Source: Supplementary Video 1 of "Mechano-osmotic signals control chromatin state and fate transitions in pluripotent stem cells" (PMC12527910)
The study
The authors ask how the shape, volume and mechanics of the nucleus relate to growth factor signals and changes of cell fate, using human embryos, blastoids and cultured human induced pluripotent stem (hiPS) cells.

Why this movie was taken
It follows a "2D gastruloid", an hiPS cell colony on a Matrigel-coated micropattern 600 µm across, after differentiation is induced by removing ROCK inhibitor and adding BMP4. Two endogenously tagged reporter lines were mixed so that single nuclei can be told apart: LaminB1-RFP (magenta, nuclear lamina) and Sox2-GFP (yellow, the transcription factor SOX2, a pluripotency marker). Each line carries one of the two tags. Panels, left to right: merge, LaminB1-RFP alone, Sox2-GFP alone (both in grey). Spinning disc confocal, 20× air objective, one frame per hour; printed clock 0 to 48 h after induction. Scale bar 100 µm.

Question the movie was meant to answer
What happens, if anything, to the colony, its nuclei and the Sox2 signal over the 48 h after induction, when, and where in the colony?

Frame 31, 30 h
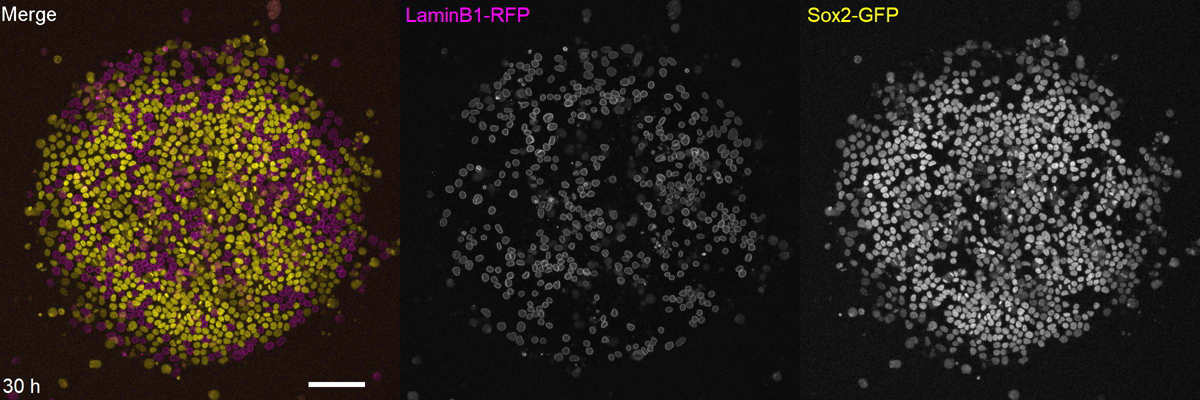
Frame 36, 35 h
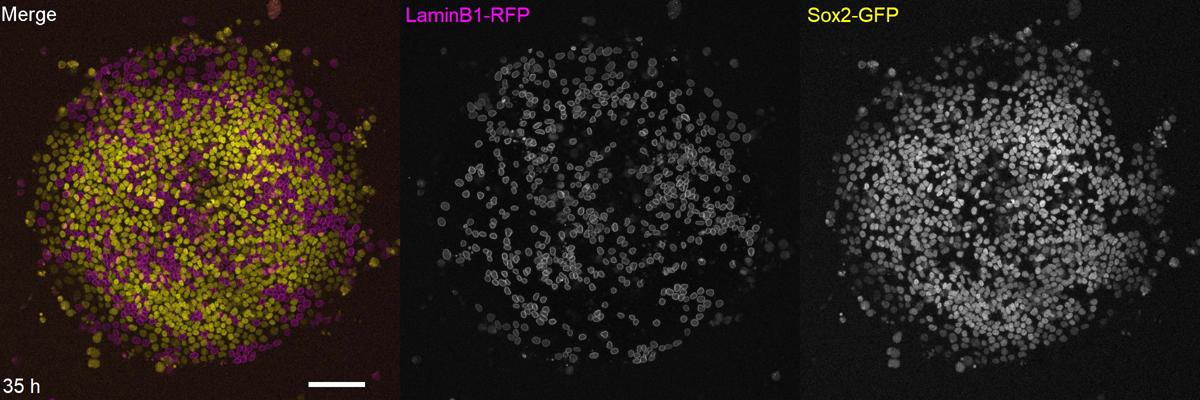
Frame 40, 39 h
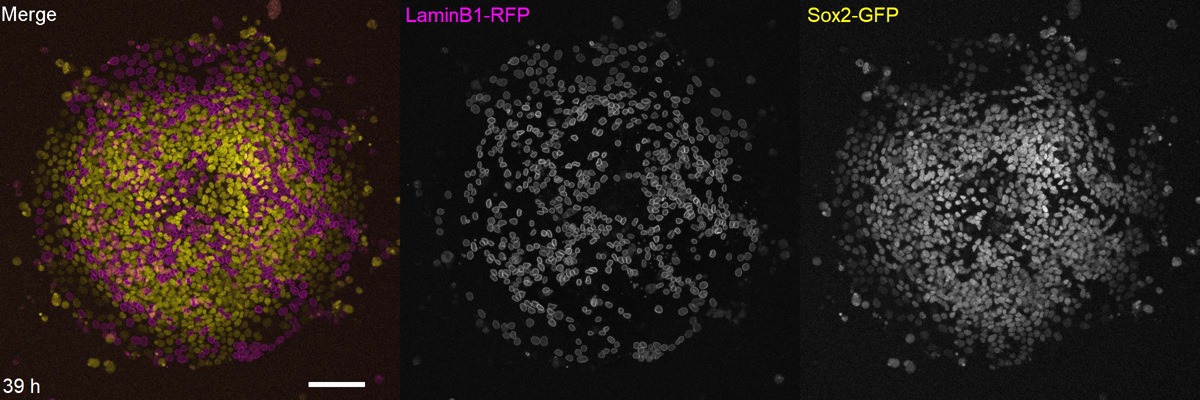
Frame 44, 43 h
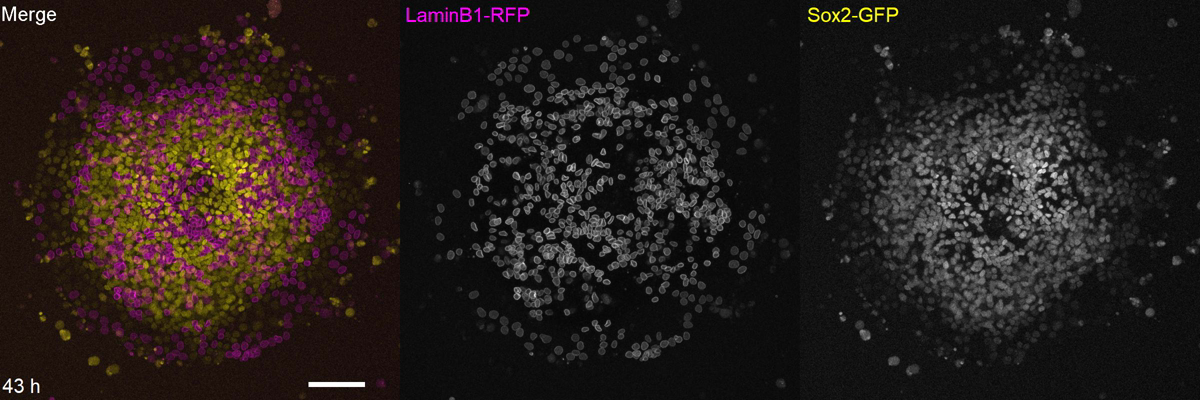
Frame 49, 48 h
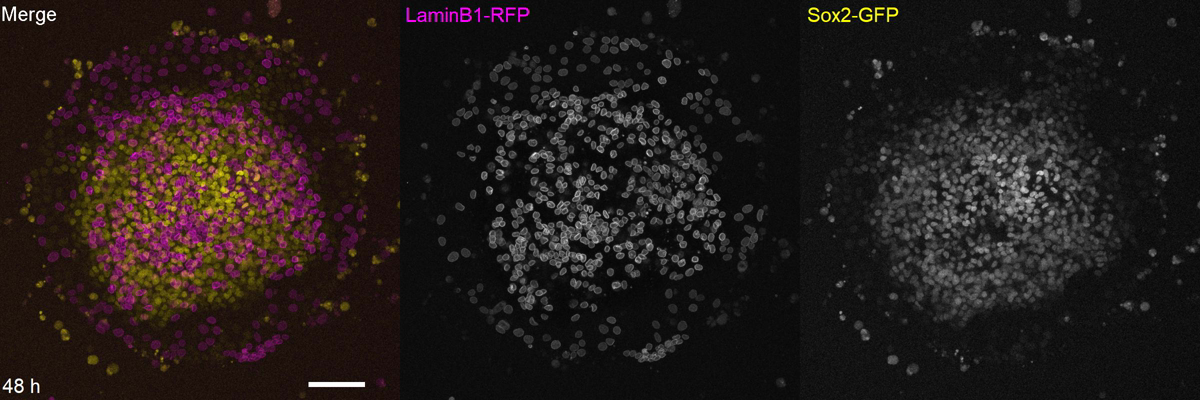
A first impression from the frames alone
A cell-poor belt opens inside the colony while the outermost cells stay put. Seen: LaminB1 nuclei, which do not depend on SOX2 level, thin out just outside the core while others remain at the outer margin, and the core edge becomes abrupt and nearly straight at the lower right by 45-48 h. Loss of SOX2 alone cannot remove LaminB1 nuclei. Inference: the core may be retracting from the rim in a second, internal contraction, the two populations may be segregating, or cells may be leaving the belt by extrusion or by moving under or over the core. From other gastruloid work, an intermediate ring of primitive-streak-like cells that move inward is expected, but no such marker is shown here.

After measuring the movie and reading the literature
Colony core pulls inward, leaving a sparse rim
In one stem cell disc filmed after BMP4, the dense middle drew inward on all sides between about 34 and 48 hours while the outermost zone moved much less, leaving a ring of sparse nuclei in between.

Cause cannot be settled from this movie: there is no myosin, force, z or fate-marker readout, and only one colony was filmed to 48 h.

What can be seen is that the dense middle of the colony moves inward in its second day. From 36 to 48 h the flow at 160-250 µm from the centre is inward in 12 of 12 sectors, at 1.1-5.1 µm/h, while no rim sector exceeds 1 µm/h inward; the same measure recovers the known early compaction at 5-10 µm/h. In 4 h tracks, 167 of 230 inner nuclei and 30 of 51 belt nuclei move inward by more than 5 µm, against 58 of 139 outer ones. LaminB1 nuclei in a belt at 241-268 µm fall from 59 at 30 h to 36 at 48 h, in 10 of 12 sectors, while the colony total stays at about 410. The belt is sparser than the ring outside it in 11 of 12 sectors. SOX2 loss alone cannot do this, as the first reader argued.

Several results narrow the claim. The margin is not fixed, only slower. Six of 12 sectors already drift inward at 28-34 h, so the start is gradual and uneven. The outer ring gains nuclei without outward flow, which I cannot explain. The belt still holds dim LaminB1 and faint Sox2-GFP nuclei. The lower right, named as clearest, shows no LaminB1 decline; there the evidence is a Sox2-line patch withdrawing past LaminB1 nuclei left at the margin. Only 34-63 of 460 nuclei could be followed for 12 h.

The best reading is that the embryonic domain moves inward and thickens, leaving a thin, spread, probably amnion-like outer population. Contraction as driver is an inference; inward migration of streak-like cells and outer spreading fit about as well.

The source text describes early compaction, reflattening and the expected radial pattern, not this. Fig. 1h nevertheless shows the outcome in a fixed colony: a dense DAPI disc, edged by Brachyury, inside a sparse DAPI rim. The '40 h' panel of Fig. 1i looks later than the movie's 40 h, by eye only. The peer review and reporting files were largely unreadable.

Spread outer cells on BMP4 micropatterns are known (PMC9106331). What remains as new is the timing and direction of the core's movement, in one colony. Useful next tests: z-stacks with a constitutive nuclear marker, Brachyury and amnion stains at 36-48 h, and late myosin inhibition.

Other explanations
1. SOX2 loss only, no movement: excluded as a full account (about 3%); LaminB1 nuclei also thin and flow inward. 2. Mosaic patchiness: explains the blank LaminB1 area at lower right, not the fall in 10 of 12 sectors (about 3% as full account). 3. Focus or projection: belt nuclei are sharp, and defocus gives no directed flow in 12 of 12 sectors; but the paper does not state how the movie was projected, so nuclei at another height may be missed (about 5%). 4. Death or extrusion: marginal debris is present, but the colony total is flat at 412 and 410; division could hide loss (about 4% as main cause). 5. Passive: inward migration of streak-like cells, growth and outer spreading without core contraction: not separated, about 35%. 6. Fate segregation by adhesion or boundary tension: fits the abrupt edge, untested, about 20%; may combine with contraction. 7. Continuation of one slow process from about 28 h rather than a distinct second event: compatible with the early inward drift in 6 of 12 sectors.

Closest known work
Nearest: PMC9106331 (Jo 2022, opened, passages read): in BMP4-treated human micropatterns the outer ring is amnion-like and 'the change to a more spread morphology that is typically observed in the outer cells depends directly or indirectly on Wnt signaling'. Same: spread, sparse outer cells around a denser interior. New here: timed inward motion of the core edge against a nearly still margin, and a density minimum between them. PMC13065977 (FATE-MAP, passages): 'the outermost cells spread more at lower densities, expanding the peripheral region'; no core motion in passages read. PMC7728446 (Minn 2020, passages): sorting among dissociated, reseeded gastruloid cells; supports segregation as a rival, not shown in the intact disc. PMC5807051 (Morgani 2018, passages): mouse micropatterns, possible inward migration of streak derivatives under the epithelium, from fixed stains. PMC8513611 and PMC5769627 (passages): nothing on this motion. Warmflash 2014 and Etoc 2016 not opened.

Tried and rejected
First velocity script gave no output; rewritten. LaminB1-bright 'core area' mask (20.2 to 16.1 x10,000 um2, 36-48 h) includes the panel label and follows mosaic patches; not used. Nuclear area is noisy (late belt 218-246 um2, centre 161-209, merged nuclei in the core), so flattening is not claimed. Sox2 counts were not used for density because detection falls with SOX2 level. Counts in the dense core are undercounts. The claim that the margin stays fixed was narrowed after short tracks showed 58 of 139 outer nuclei moving inward.

